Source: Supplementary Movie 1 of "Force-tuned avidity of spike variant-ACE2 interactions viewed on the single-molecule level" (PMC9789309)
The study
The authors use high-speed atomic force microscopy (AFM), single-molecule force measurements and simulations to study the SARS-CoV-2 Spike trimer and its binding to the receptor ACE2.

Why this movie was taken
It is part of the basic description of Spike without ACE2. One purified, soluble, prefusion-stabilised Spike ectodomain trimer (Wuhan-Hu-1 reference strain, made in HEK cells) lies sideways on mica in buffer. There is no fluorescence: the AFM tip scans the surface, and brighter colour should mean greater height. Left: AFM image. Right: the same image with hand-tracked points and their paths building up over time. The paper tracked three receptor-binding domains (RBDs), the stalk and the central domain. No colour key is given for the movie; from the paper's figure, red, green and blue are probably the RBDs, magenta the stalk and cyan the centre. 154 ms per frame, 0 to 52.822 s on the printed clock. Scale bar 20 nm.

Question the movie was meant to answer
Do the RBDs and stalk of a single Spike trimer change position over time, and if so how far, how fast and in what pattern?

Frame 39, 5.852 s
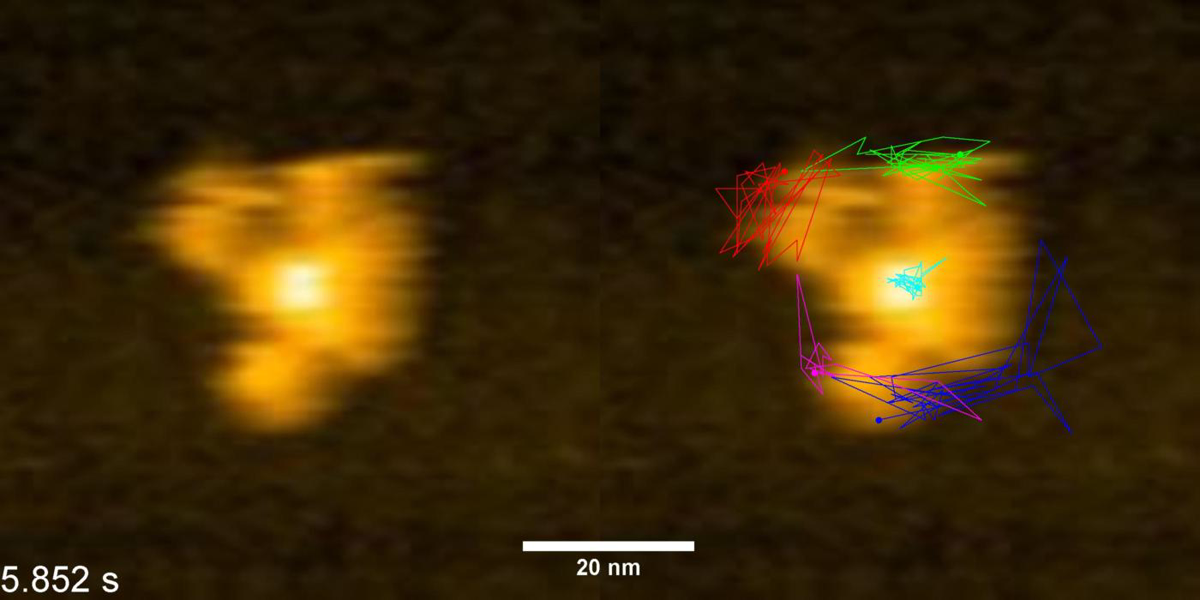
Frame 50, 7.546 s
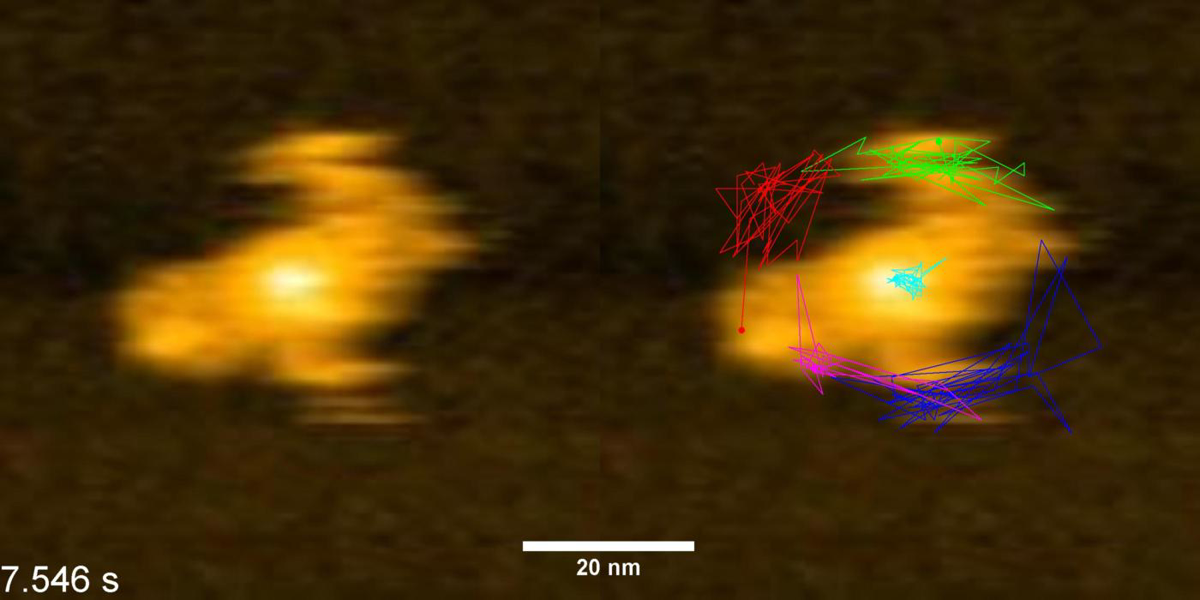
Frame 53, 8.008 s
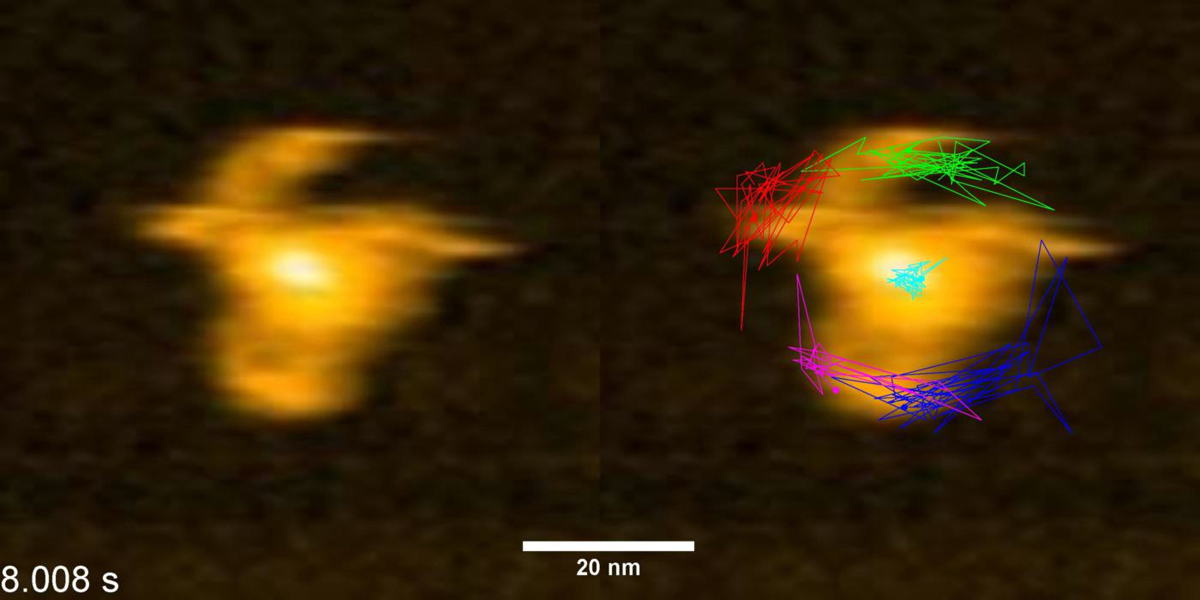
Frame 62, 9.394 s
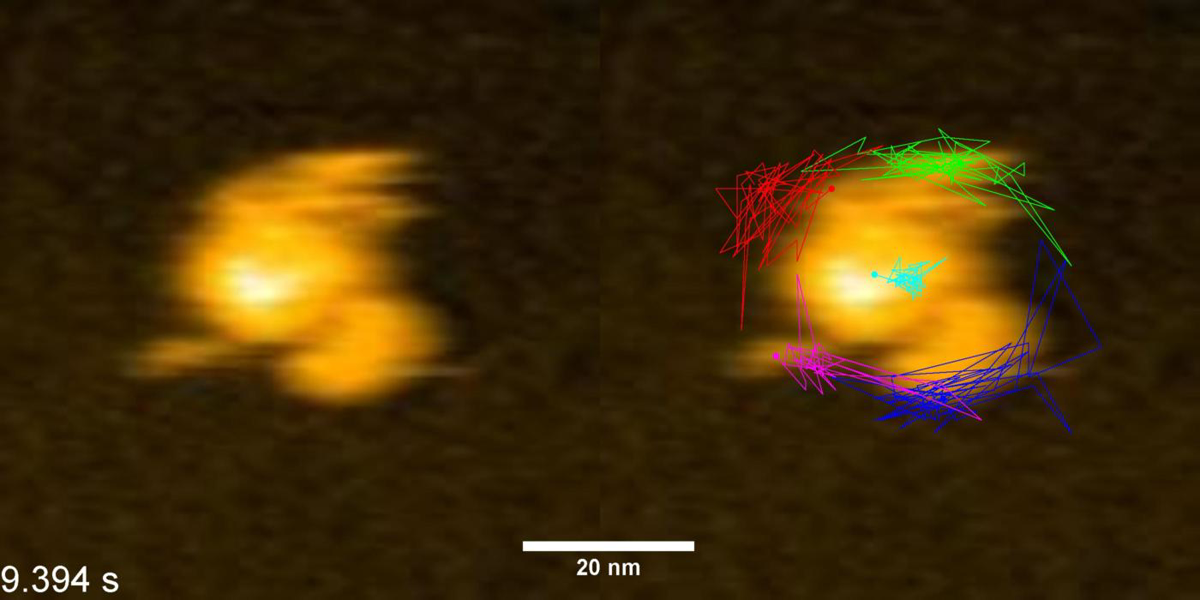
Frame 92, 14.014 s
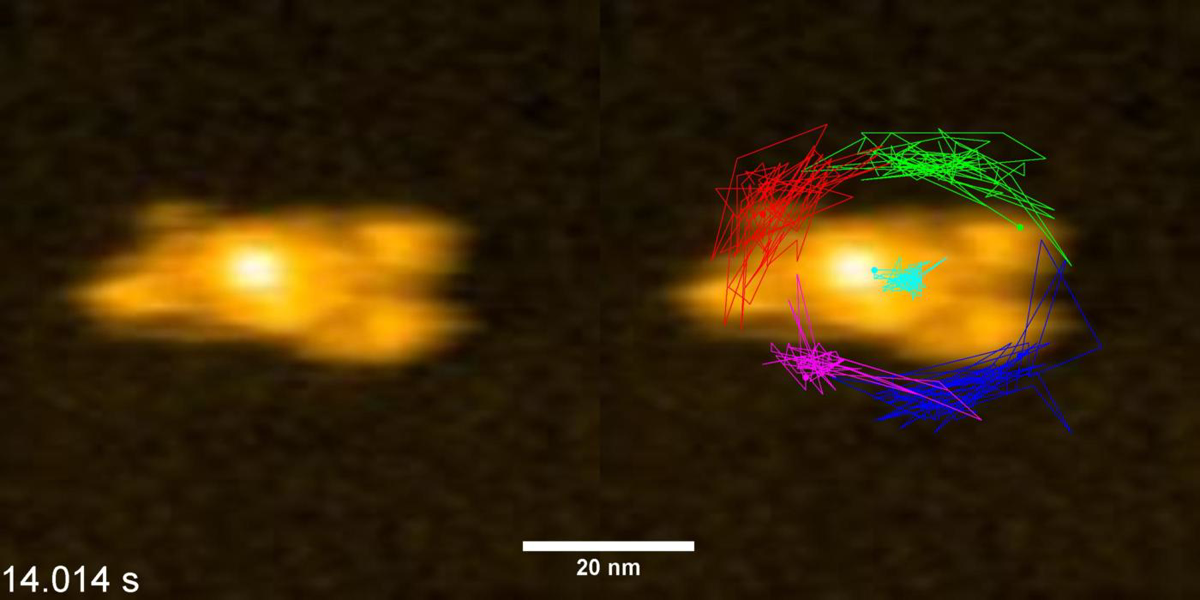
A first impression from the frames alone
Rounded lobes nearly or fully separate in the image, then reconnect, implying a long thin tether. Seen: several outer bodies stand about 20–25 nm or more from the core behind a faint link or dark gap, keep a rounded form, and are reconnected in later frames. More than one of the lobes does it. Established: an RBD up-down hinge alone gives a much shorter reach. Inference: a larger S1 piece, perhaps RBD plus N-terminal domain, may swing out on a linker too thin or mobile to image, or the trimer samples a loosened prefusion state. Tip broadening inflates both lobe size and reach, and a gap can also arise when a domain moves between scan lines.

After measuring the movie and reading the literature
Spike lobes reach far out and return
In one filmed coronavirus Spike, a rounded outer lobe sat about 20-24 nm from the centre behind a nearly vanished neck in only 2 of 344 frames, and the long reach itself is already measured, modelled and pictured in the source paper.

What the lobes are, and whether a tether holds them, cannot be tested here: there are no raw heights, tip shape, domain labels or locked Spike. What can be counted is modest. In one Spike molecule, a rounded lobe at least 20 nm out with a neck below 0.4 of its own signal appears in 2 of 344 frames, 123 and 259. One event, frames 122-124, is followed through: a body at the right on a neck, then almost cut off at 23.5 nm, then joined again, with the authors' blue RBD marker on it.

The first reader's account is too strong. None of the five named events is fully separate; a bridge remains in each. Three of five reach 20 nm; frames 150 and 177 lie near 14 nm. Of 32 frames with a weak neck, 28 contain thin streaks, as expected from a domain moving between scan lines. Frame 123 resists that, since its gap runs along the fast axis. The direction test is not clean either: in Movie 3 only a quarter of the few separated lobes lay along the slow axis.

Repeats are weak. The strict event occurs in 0 of 2 other wild-type movies; under a loose test it is 4 of 156 frames against 48 of 344 here, and those movies probably show another orientation. The N234Q body is compact, but the lobe test did not complete on it.

A toy tip model with a 1 nm strand leaves a quarter of lobe height at 20 nm, compatible with a thin link. Yet a 6 nm tip leaves 0.41 at 18 nm with no strand, and the published processing smoothed images and removed scars. Lobe signal share, 15-18%, exceeds an RBD's mass share but is inflated.

The source paper already has the central point: 10-20 nm extension, plotted values to about 31 nm, a contrast with 48 A in cryo-EM, flexible linkers, and a model with an RBD clear of the core. Fig. 1a and 1g show a necked far lobe much like frames 122-123. A later paper gives 10-40 nm and no extension difference between two size-exclusion fractions, which weakens the loosened-trimer reading. Only the near-gaps that close again and the unknown domain content are left; an RBD on flexible flanks, broadened by the tip, is the likeliest cause, inferred and not shown.

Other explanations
1. Loosened trimer, or RBD plus NTD/whole S1 swinging out: about 12%. For: loosened trimers are reported for soluble Spike; large signal share. Against: a later paper finds equal RBD extension in the two Wuhan-1 size-exclusion fractions, 20.72 vs 19.95 nm, though on a HexaPro backbone.
2. Raster motion or scar removal alone, with no unusually long reach: about 15%. Explains thin streaks; poor for rounded f123. Not tested by simulation.
3. Stalk end tracked as an RBD: about 7%. A hinged thin stalk gives a lobe on a neck; against, far lobes appear on several sides.
4. Passing free fragment: about 4%. Loose particles exist in Movie 11 and enter the field in Movie 3; here the background is clean and f122-124 are continuous.
Mica adhesion or tip force could drive the reach under 1 or the main reading. The authors saw no dragging and cite N234Q as the control, but a different, more stable mutant does not exclude it.

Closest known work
Nearest: PMC9789309 (source, opened): same molecule, same reach, linker explanation. Left over: only the description of near-gaps that close again (2 of 344 frames strict) and the unanswered lobe identity.
PMC13528683 (opened, 2026, overlapping authors): high-speed AFM, Wuhan-1 RBD extensions 10-40 nm, mean about 20 nm, attributed to surface contact; no extension difference between its two size-exclusion fractions. Near-gaps not discussed in the passages read.
PMC10543594 (opened, 2023): loosely associated open-trimer ectodomains by ensemble methods; describes Costello et al. 2022, which I did not open. No single-molecule images of lobes.
PMC10573103 (abstract only): ultracentrifugation of open and closed Spike.

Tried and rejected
Fixed-threshold components missed all named frames and flagged mostly thin slow-axis pieces; replaced by neck analysis. Signal share to separate RBD from S1: not decisive, colour compressive and tip broadening. Strict lobe metric crashed on Movie 11; solidity and radius used instead, which do not test lobes directly. Movie 10 counts (11/26 frames separated) discarded because a floppy neighbour lies in range. Slow-axis bias as proof of raster motion: not consistent in Movie 3. The toy tip model as proof of a tether: rejected, a blunt tip can leave a bridge. Raster-motion simulation and deconvolution: not done.

